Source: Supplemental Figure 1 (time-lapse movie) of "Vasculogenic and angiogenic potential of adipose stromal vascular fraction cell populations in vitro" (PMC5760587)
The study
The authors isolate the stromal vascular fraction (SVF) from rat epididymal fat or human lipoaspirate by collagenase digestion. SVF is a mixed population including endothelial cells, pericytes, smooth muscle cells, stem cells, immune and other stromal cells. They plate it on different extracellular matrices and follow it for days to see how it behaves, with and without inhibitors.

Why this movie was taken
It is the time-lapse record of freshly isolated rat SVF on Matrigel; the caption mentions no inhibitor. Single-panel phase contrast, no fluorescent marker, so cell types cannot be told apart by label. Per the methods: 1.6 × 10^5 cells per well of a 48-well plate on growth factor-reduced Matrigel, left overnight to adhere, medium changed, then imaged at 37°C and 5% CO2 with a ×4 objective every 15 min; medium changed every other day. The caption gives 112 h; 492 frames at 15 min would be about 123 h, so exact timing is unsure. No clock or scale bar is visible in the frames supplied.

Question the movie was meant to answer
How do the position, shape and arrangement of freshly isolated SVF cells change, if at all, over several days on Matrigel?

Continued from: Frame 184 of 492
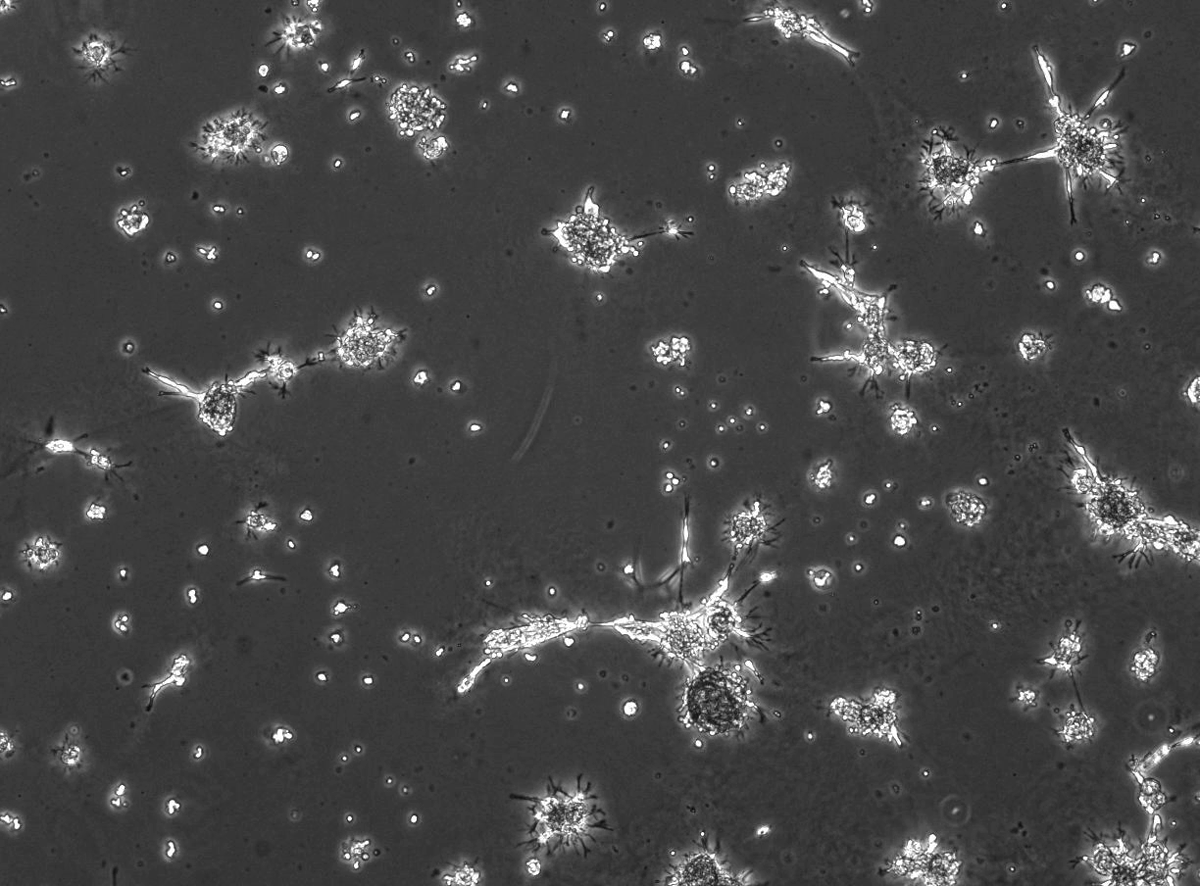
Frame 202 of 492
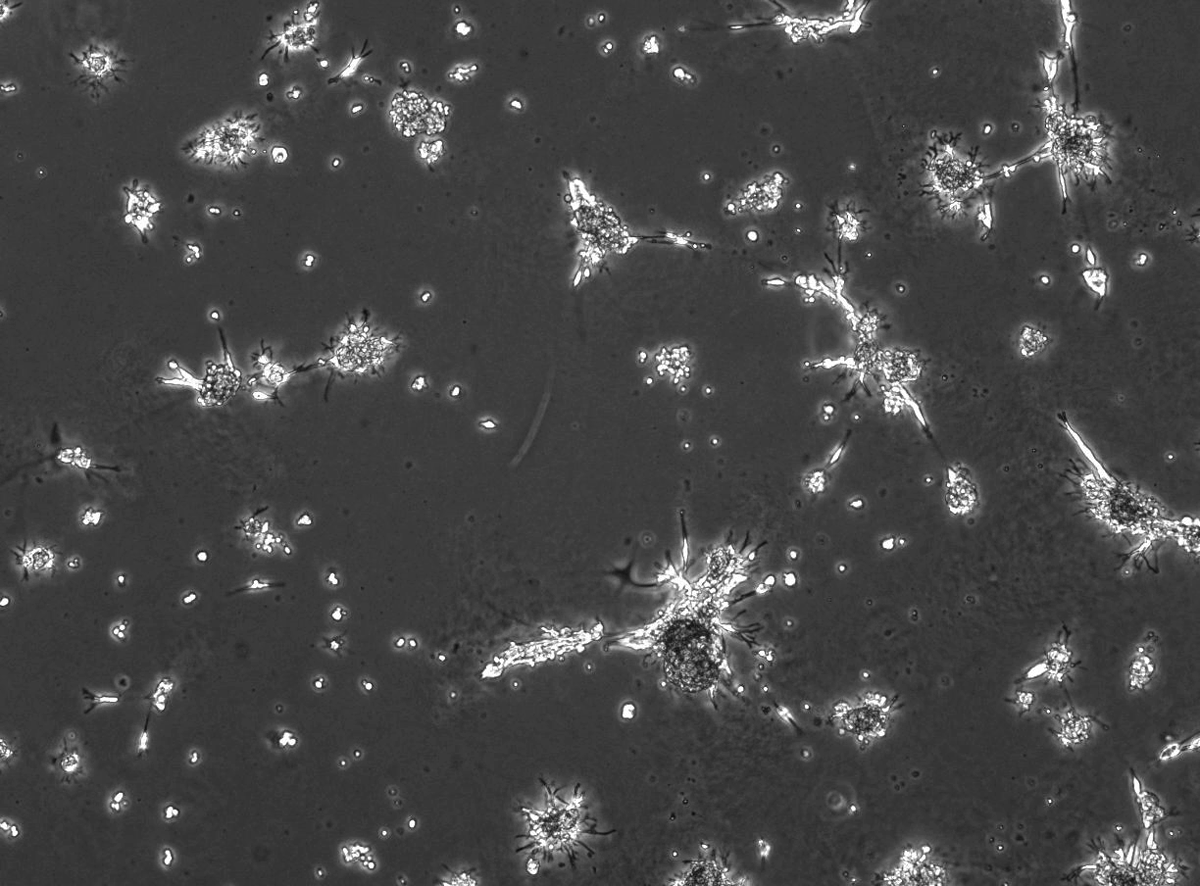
The stromal vascular clusters keep turning new contacts into mergers over a nominal 4.5 h, and their pulling also puts older cords at risk. The hub's recent sprout thickens into a broad neck, then shortens until the spiky clump above is gathered in, while the dense largest aggregate is drawn up against the hub. This repeats the contact, thickening and shortening sequence, consistent with cells moving onto the strand and actomyosin hauling it in.

The multi-armed cluster above and to the right absorbs a small clump, then sprouts from that same side to a more distant one. Bright cell bodies then follow the thin leading process.

At the lower right margin, a curved cord separates midway and its ends draw apart, probably because tension exceeded adhesion. The arched bridge is now barely continuous.

Beside the hub, a rounded cell flattens into a dark star shape, indicating firmer matrix adhesion. The central clump and multi-armed cluster extend toward each other, and in the last half hour or so a very faint thread appears in the gap between their tips. It could be a first fine contact, but nothing yet shows that it bears tension.

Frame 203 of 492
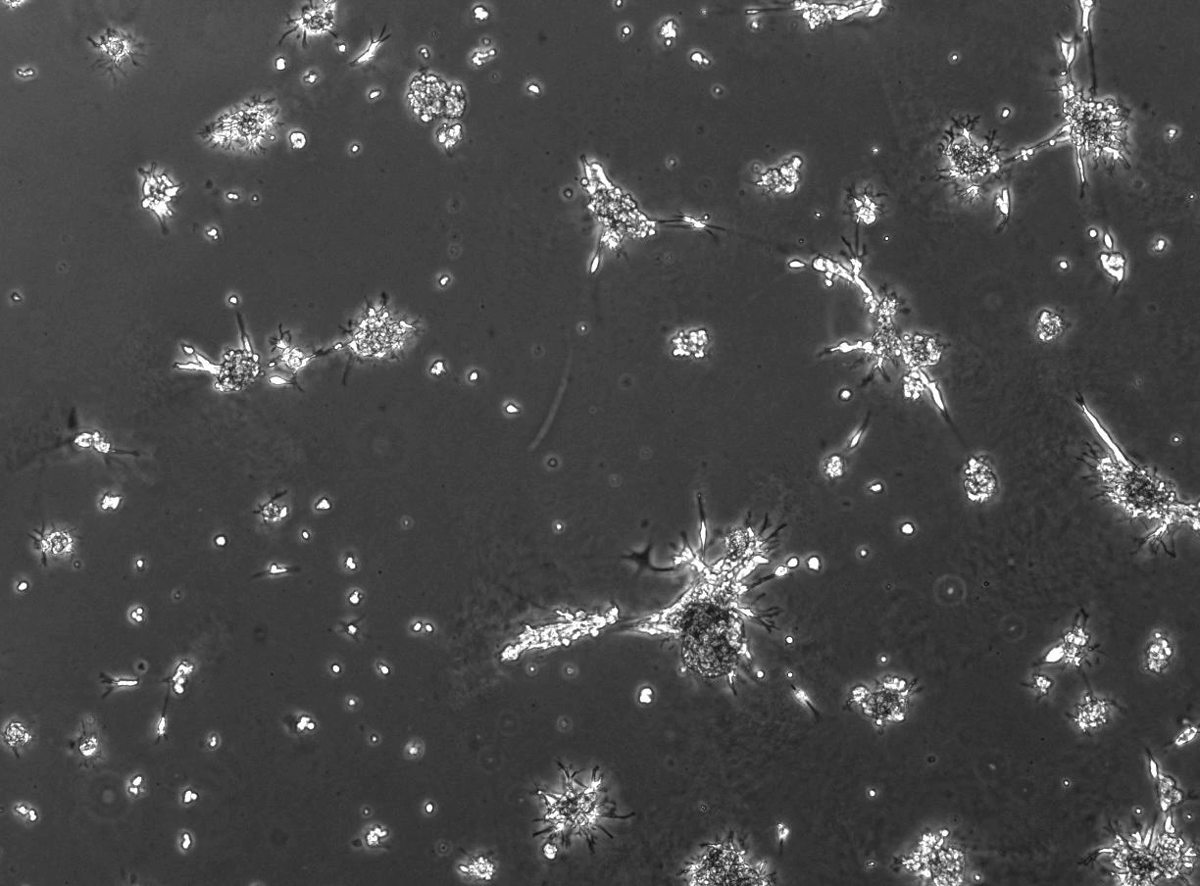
Between these frames the stromal vascular clusters barely reorganise; the main change is a loss of loosely held cells. The whole field jumps together, and several small round cells disappear, including those beside the isolated central group and in the gap below it. A left-hand clump also sheds cells. This fits the plate being handled for a medium change, due around now at nominally two days, although the frames cannot confirm that. If so, the missing cells had little grip on gel or neighbours, and some may already have been dead.

Spiky clumps, spindle cells, the flattened star-shaped cell and the main cords hold their places, so their adhesion probably withstands this disturbance. The hub's dense core looks slightly less compact at its edge, perhaps another effect of handling.

The faint thread between the central clump's sprout and the multi-armed cluster is easier to see and spans most of the gap. It was already there before the disturbance, so it is not new outgrowth, and its survival suggests some attachment at both ends, although contact remains provisional.

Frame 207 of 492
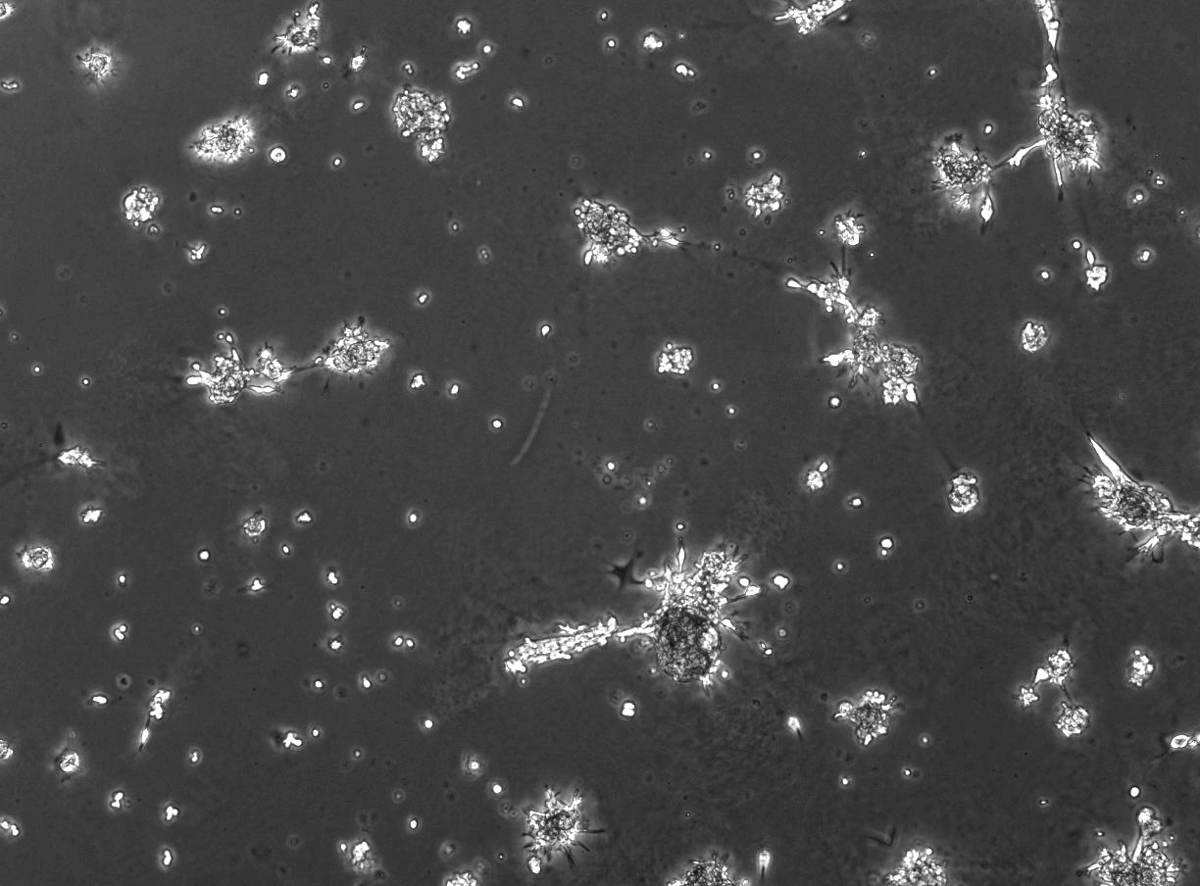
The stromal vascular cells are withdrawing their protrusions across the whole field, within a nominal hour of the suspected medium change. Spiky clumps lose many radial processes and round up, the central clump draws in two sprouts, and the spindle cell beside a small clump rounds up. The multi-armed cluster's sprout toward its distant neighbour shortens, leaving only a thin thread. Such synchrony, in clumps that do not touch, points to a shared cue rather than local pulling. Cooling during handling or contractile signals in fresh medium, such as serum lipids activating RhoA, could drive actomyosin contraction, but neither is shown. My earlier statement that spiky and spindle cells withstood the disturbance was premature: they stayed attached, but their protrusions did not hold.

The flattened star-shaped cell, the right-hand margin's stout sprout and the main cords persist, suggesting firmer anchorage. The thread between the central clump and multi-armed cluster also remains, making real contact more likely. Small, partly out-of-focus bodies gather above the hub, probably resettling loose cells.

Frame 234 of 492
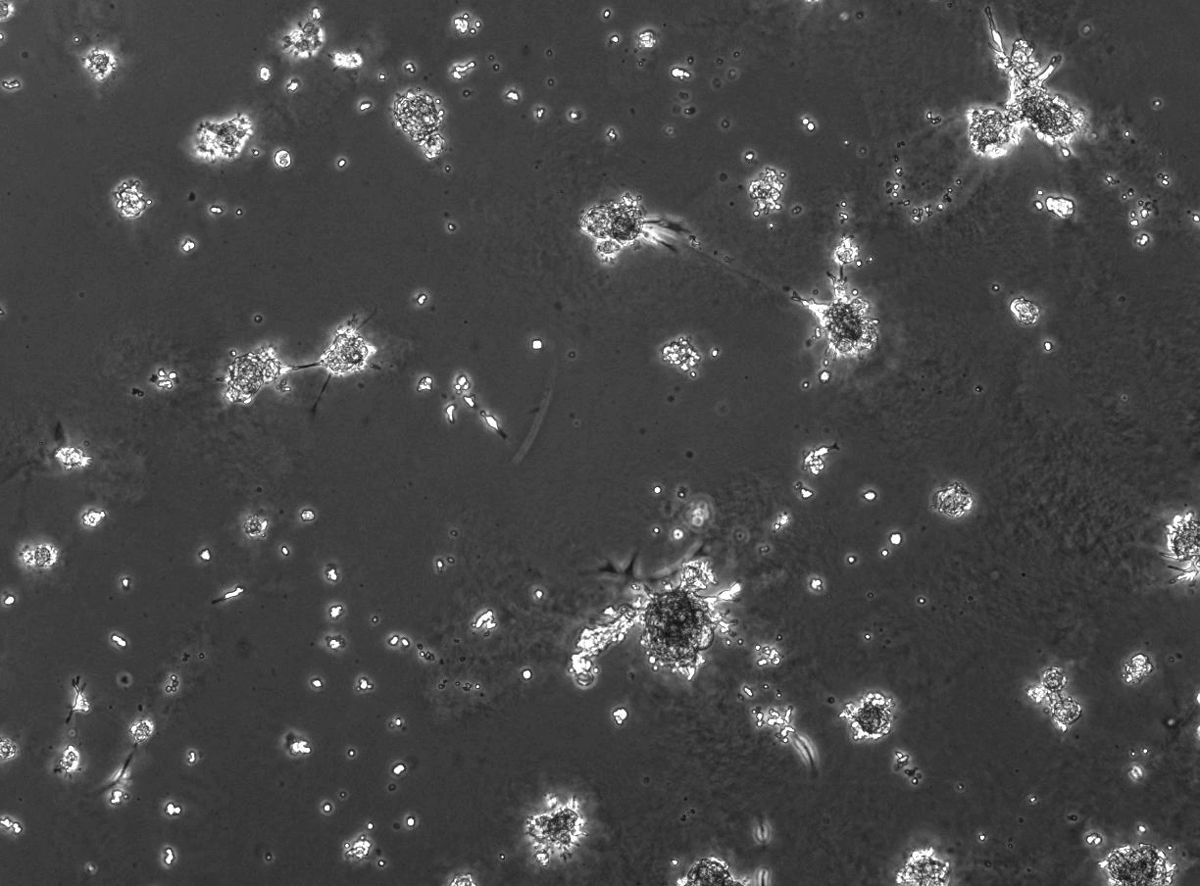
Contraction now dominates: over a nominal 7 h the stromal vascular clusters collapse along their links into fewer, denser masses. The multi-armed cluster rounds into one thick body, and the star-shaped cluster at the upper right closes its bridge to its spiky neighbour while their cord toward the field edge shortens. The hub hauls in its elongated arm, and in the left-hand chain the two nearest clumps fuse, tethered to the third by a short dark process. This fits sustained actomyosin tension after the protrusions withdrew. Darker cores probably reflect thickness, though cell death inside is possible.

Tension also costs connections: the multi-armed cluster loses its thread to the distant lower clump, while its link to the central clump survives. The right-hand margin's stout sprout retracts as its cluster moves outward, so its persistence was not lasting anchorage. Small bodies rim ground vacated by the upper clump, perhaps cells left behind or shed.

Protrusion partly recovers. The central clump fans out processes, spread cells extend around the hub, and spindle cells appear in sparse regions, so the retraction was not general loss of viability.

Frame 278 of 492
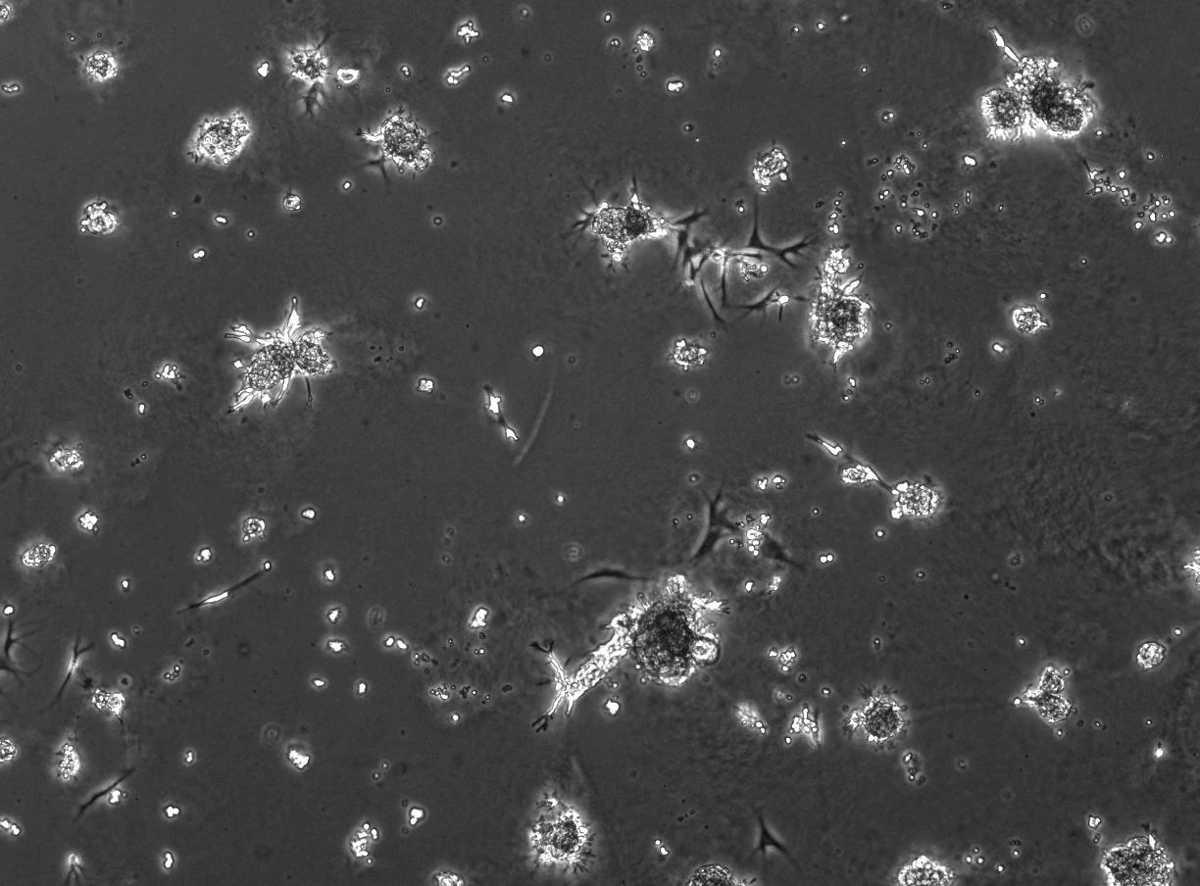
The stromal vascular clusters now release flattened, migrating cells as well as contracting, over a nominal 11 h. The thread from the central clump to the multi-armed cluster fades within about 3 h. As it goes, the central clump streams elongated cells into the gap, at first close to the thread's line, where they spread into branched, phase-dark stars that nearly rebuild the bridge as a loose cellular mesh. Such flattening suggests stronger integrin grip, and the shapes resemble stromal cells or pericytes, though endothelial identity cannot be excluded.

Traction still merges neighbours. In the left-hand chain, the short tether between the fused pair and the third clump holds its length until about mid-interval, then thickens and closes within about 3 h, as expected once cells move onto it and pull; the fused mass then sprouts anew. A small group contacts a round clump by a thin process, and the clump is drawn toward it.

Above the hub, star-shaped cells separate from its edge and approach a small group, while the hub's arm lengthens and forks at its tip. Protrusion has thus recovered even in several upper-left clumps, though many small cells stay round.

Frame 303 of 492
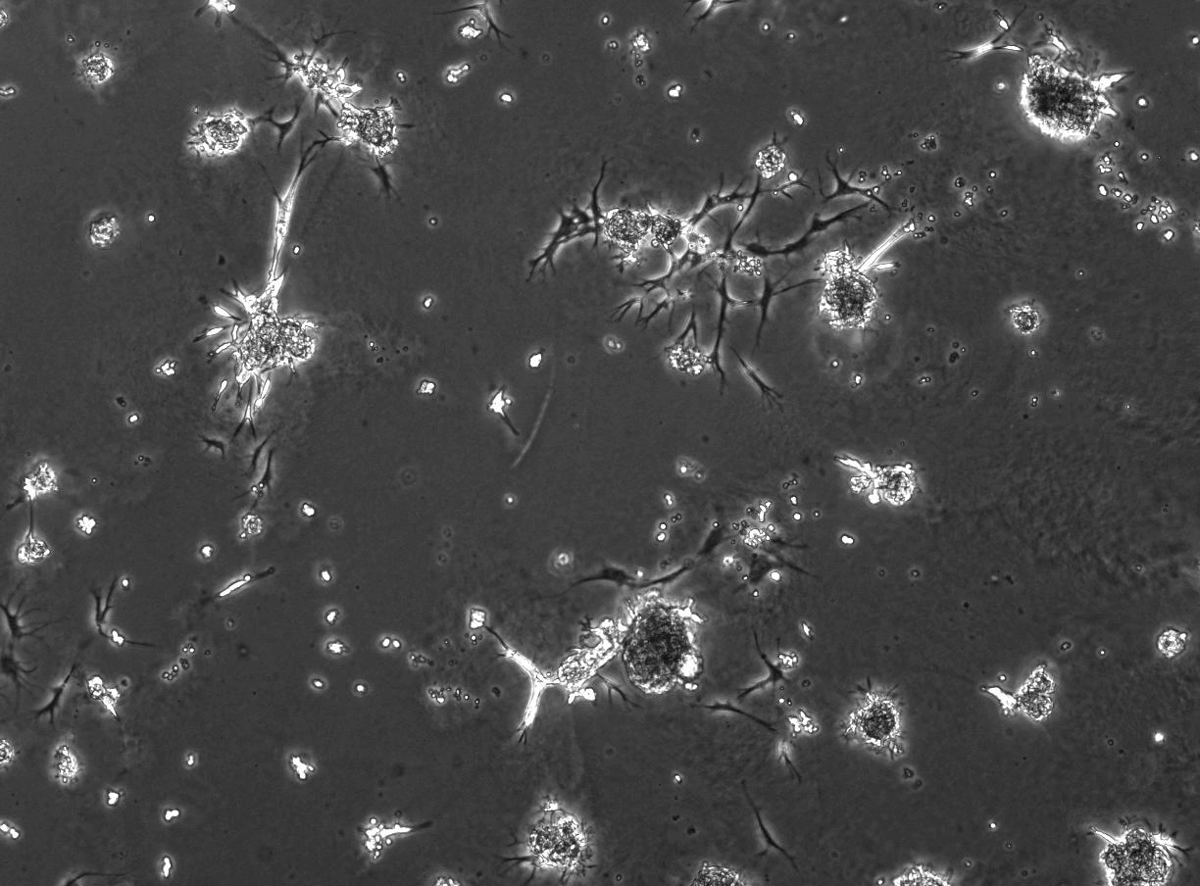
Outgrowth now outpaces collapse: over a nominal 6 h, stromal vascular cells build longer multicellular links while traction still merges close neighbours. The left-hand spiky mass shoots a process across wide open gel within the first couple of hours. Its tip forks, cell bodies fill it, and it meets the upper-left clumps, which are themselves becoming joined by star-shaped cells. This looks like leader-and-follower migration, perhaps steered by tension in the gel or by secreted factors, though neither is shown.

Around the central clump, branched phase-dark cells expand the mesh and reach small groups above and below. Staying spread and connected without pulling tight suggests their matrix grip balances contractility. The hub's arm becomes a clear Y, and star-shaped cells above it join end to end.

Contraction continues locally: the upper-right pair rounds into one mass, and the small group fuses with its round clump, whose process then shortens. Links remain regional, and neither endothelial identity nor lumens can be established.

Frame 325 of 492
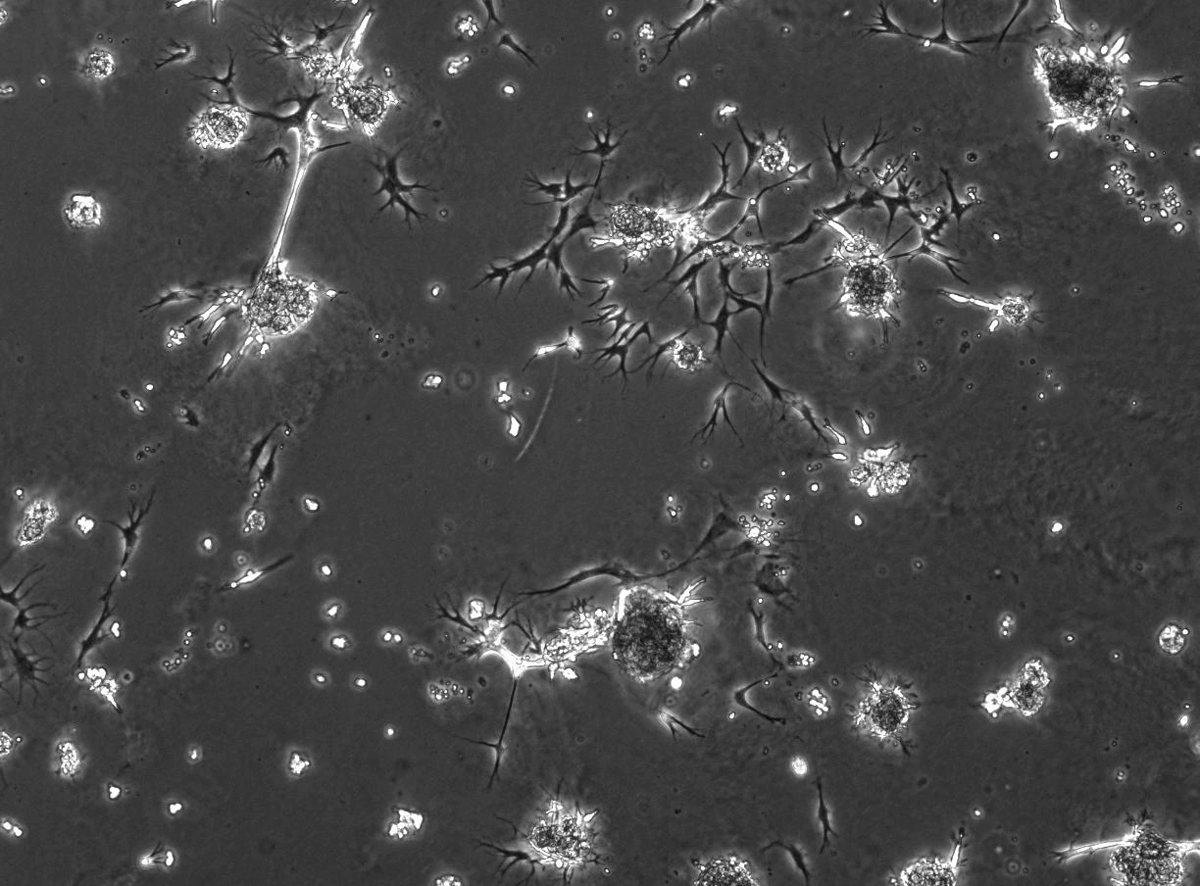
The stromal vascular cells keep expanding their migratory mesh while traction draws linked masses together, over a nominal 5.5 h. Around the central clump, branched phase-dark cells advance outward and surround much of the neighbouring round cluster. One chain extends downward as spindle cells emerge from the fused small group, nearly closing the gap late on. Outgrowth from both sides suggests mutual guidance, by matrix tension or secreted cues, but chance encounter is possible. The cells change branches as they advance, so this is a moving assembly rather than a fixed capillary-like network.

The left-hand mass moves up its long cord, which shortens and loses bright cell bodies, consistent with actomyosin traction. Its trailing star-shaped cells stay behind. At the left edge, two small clumps joined by a process merge.

The hub's Y was not a stable branch: its lower arm thins to a single dark process as cell bodies gather at the fork. A small isolated right-hand clump rapidly gains a long process toward the round cluster, without clear contact.

